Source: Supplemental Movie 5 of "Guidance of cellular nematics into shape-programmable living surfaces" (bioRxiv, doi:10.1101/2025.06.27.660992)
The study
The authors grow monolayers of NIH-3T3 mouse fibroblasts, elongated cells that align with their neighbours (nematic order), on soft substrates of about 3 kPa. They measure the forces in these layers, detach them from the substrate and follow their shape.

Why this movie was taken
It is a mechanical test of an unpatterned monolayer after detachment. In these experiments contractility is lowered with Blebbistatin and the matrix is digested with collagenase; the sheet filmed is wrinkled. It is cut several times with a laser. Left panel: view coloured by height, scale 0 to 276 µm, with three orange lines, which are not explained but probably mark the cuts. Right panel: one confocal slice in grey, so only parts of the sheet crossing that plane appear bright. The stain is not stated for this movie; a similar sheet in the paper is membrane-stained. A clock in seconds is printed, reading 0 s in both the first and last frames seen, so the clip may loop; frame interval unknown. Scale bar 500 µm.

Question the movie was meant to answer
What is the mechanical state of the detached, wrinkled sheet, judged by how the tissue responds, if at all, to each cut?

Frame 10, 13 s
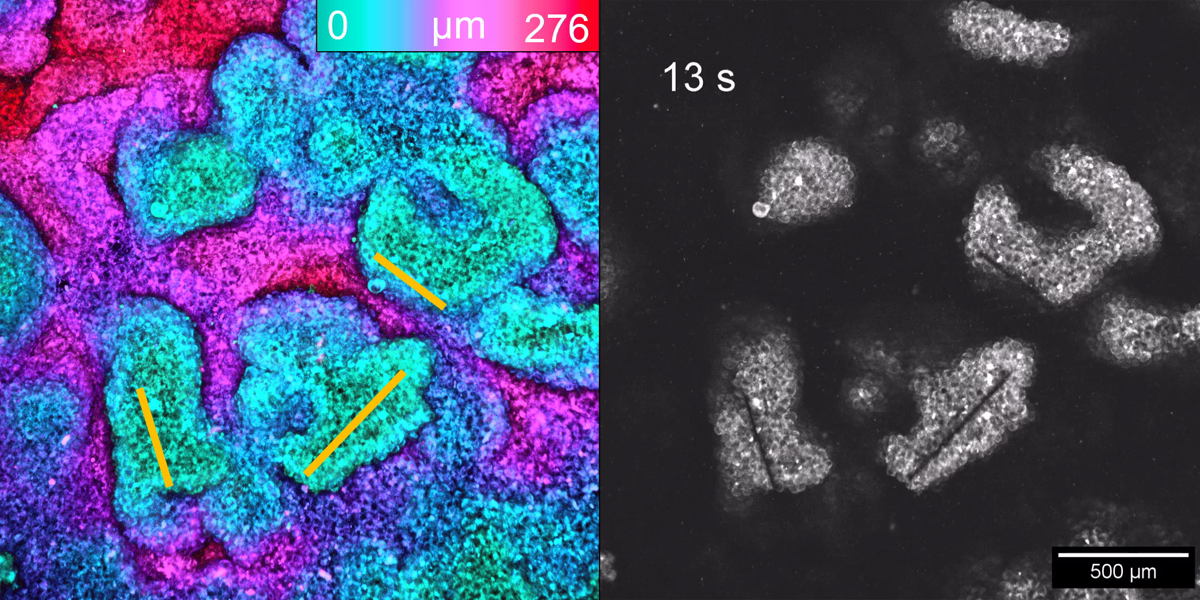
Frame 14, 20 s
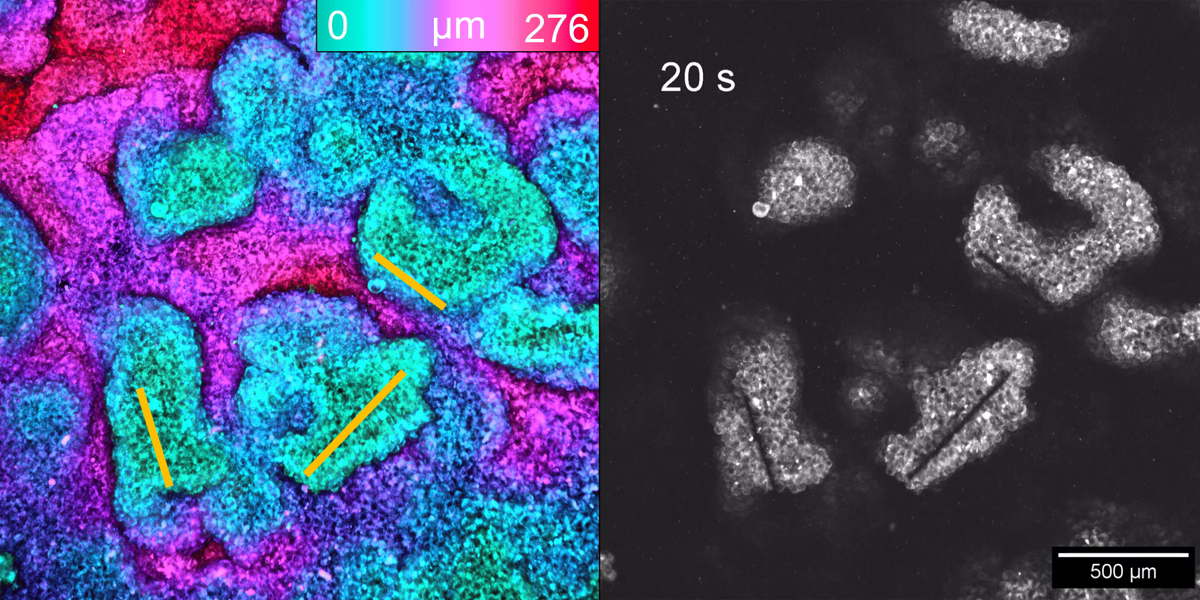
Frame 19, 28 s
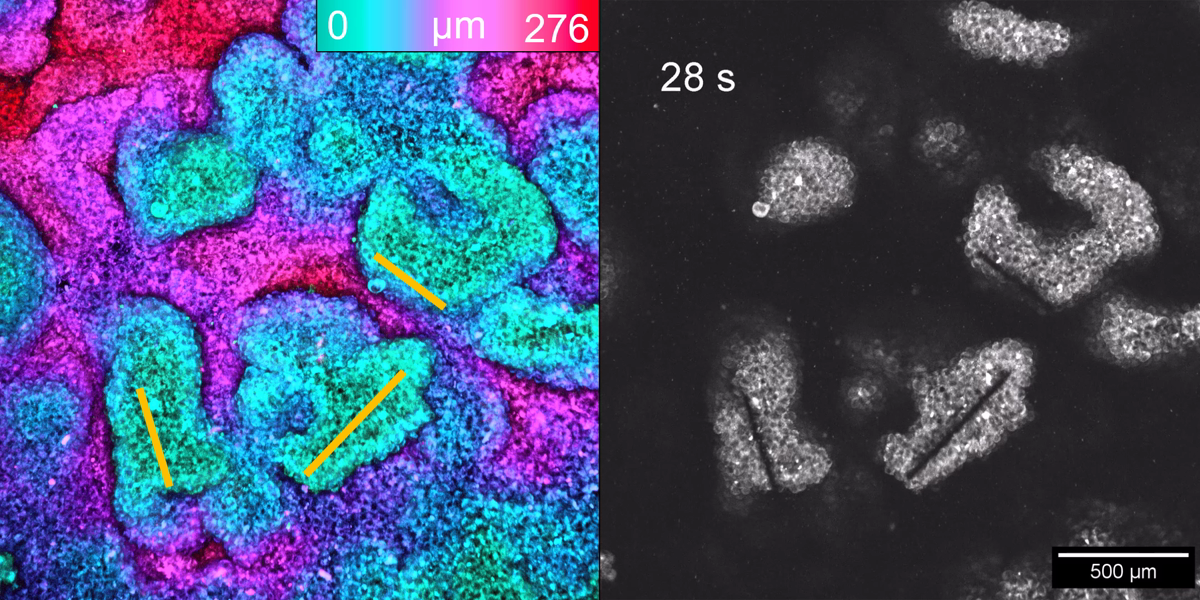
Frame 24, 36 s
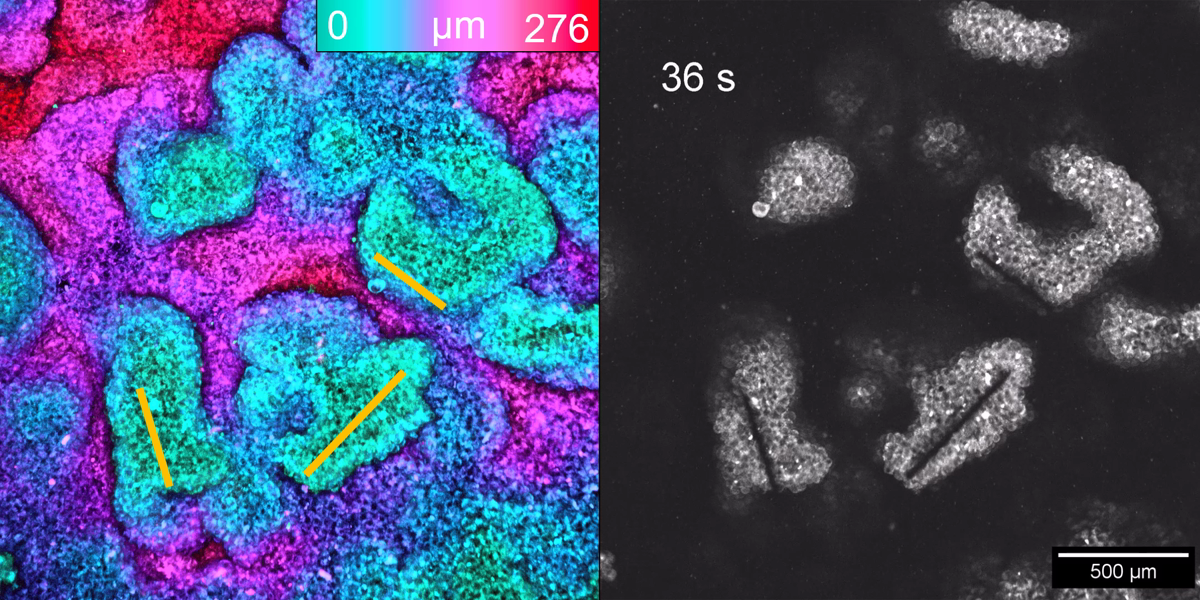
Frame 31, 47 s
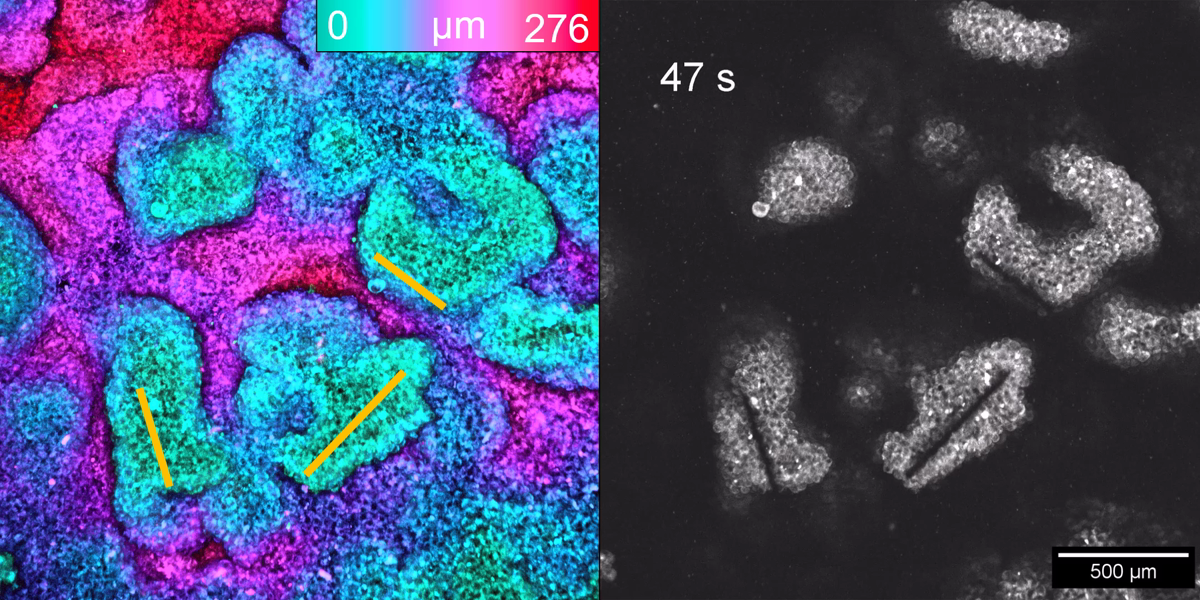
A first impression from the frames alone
The cut fold seems to relax in two modes: edge opening that fades, and a joint slide of both halves at nearly constant speed. Seen: both halves move toward the hollow, so the outer half moves toward the cut rather than recoiling from it. From the earlier measurements, edge separation grows by about 1-2 µm by 20 s, about 5 µm by 28 s, about 7 µm by 36 s and about 9 µm by 51 s, so it fades. The outer half keeps drifting at roughly 0.2-0.3 µm/s from about 20 to 47 s with little slowing. Established: a cut in a layer under symmetric tension should drive its edges in opposite directions. Inference: the fading part may be viscoelastic release of a little stress. The steady part may be a different process, such as the fold tilting or settling, a force imbalance between the hollow side and the outer slope, or fluid leaving the space under the fold through the cut. A single-exponential recoil would merge these and misstate the stored stress.

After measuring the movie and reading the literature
Cut fold slides while its gap opens
In one cut of one floating, wrinkled fibroblast sheet, both sides drift the same way while the gap opens about 7-8 µm; the drift also slows and carries uncut neighbouring tissue, so it is not a steady motion of the cut fold alone, though it fades somewhat later than the opening.

What could not be tested comes first: the movie has one sheet, three nearly simultaneous cuts and one optical slice, so the cause of the motion cannot be isolated, and no other movie cuts a detached sheet. One result I first relied on also failed its control: a single shared time course explains 99.8% of flank motion, but simulated data with a truly steady slide score just as high. I withdraw it.

The kinematics at the longest cut are real. Motion normal to the cut starts near 13 s; in 6 of 6 segments both flanks then move toward the hollow, and in 6 of 6 they separate. By 51 s the inner flank has moved 16.0 µm and the outer 9.3 µm, so the outer half moves toward the cut. In the attached sheet of Movie S7 the flanks instead move in opposite directions.

The claim of two modes is half right. The slide is not steady: 12 of 12 flank patches are slower late than early, and the mean falls from 0.38 to 0.26 µm/s. The outer half alone looks steady because it is the mean minus half the opening. Yet the opening does fade sooner. Its time constant is about 41 s against 62 s for the mean, shorter in 5 of 6 segments, and separate fits are favoured by dAIC 20, a figure inflated by serial correlation.

The slide is not confined to the cut fold. An uncut cluster nearby moves 13.6 µm, falling to 0.7 µm at the top of the field, which excludes stage drift. Sections of the cluster and cut fold shrink in step with the slide while the bottom edge grows, so the neighbourhood also moves out of plane. At the left cut, 3 of 3 segments share a direction but only 1 of 3 opens, so opening is shown for one cut only.

The best explanation, about 65%, is one release of residual tension across a connected folded sheet, with the local opening settling before the long-range shift. That is inference. Two independent processes remain possible (17%), as does tilt as the main cause (13%). Fluid escape is untested.

The paper reports only residual tension; Figs 1, S3, S7 and S8 do not plot this experiment. The nearest paper read describes two-timescale recoil in fly wing. What remains new is a joint shift larger than the opening in a detached folded sheet, in one cut. Single cuts with fast z-stacks would decide.

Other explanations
1) Two physically separate processes, opening plus an independent slide: about 17%. For: shorter tau for the opening in 5 of 6 segments and dAIC 20. Against: 12 of 12 patches slow, so the slide is not steady; nothing identifies a second cause. 
2) Tilt or settling out of plane as the main cause: about 13%. For: section areas follow the slide (r -0.95 to -0.99 for cluster and cut fold). Against: cell texture remains trackable (11 of 12 patches at 0.83-0.96 at 51 s) and displacement steps at the cut. A contribution is likely; cause and effect are not separable. 
3) Fluid leaving through the cut: about 3%. No test possible; the paper calls the sheets free-floating. 
4) Stage or focus drift, or splicing: about 2%. Far regions stay still and areas change both ways; the loop is identified. 
5) Cross-talk among the three cuts setting the direction: not separable; included in the best explanation.

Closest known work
PMC10843330 (passages read) is nearest: fly pupal wing, line ablation, displacement fitted with two exponentials (<1 s and about 20 s) and two Kelvin-Voigt elements in series. Same: a single exponential can misdescribe recoil. Differs: in vivo epithelium, displacement of the nearest bond, no joint slide, and a fast mode below this movie's roughly 2 s interval. Left as new: a same-direction shift larger than the opening in a detached folded sheet, n = 1 cut. PMC10329037 (passages read): stress in pressurised curved epithelia; ablation only cited as a method in the passages read. PMC13033030 (opening only): theory of monolayer response to ablation. PMC9844985 (opening only): active shells with nematic tension.

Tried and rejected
Shared-mode SVD: rejected by the positive control, no power. Stage drift and pre-cut normal motion: not found. Loop artefact: one loop analysed. Patch map gave no output, rerun coarser. Dark-line width as opening: rejected, it widens to 23 µm by 13 s while the flanks separate 0.4 µm. One left-cut patch diverged; left cut redone in 3 segments, all tracked, lowest correlation 0.70. Upper cut untrackable. S7 tracking failed, replaced by a kymograph.

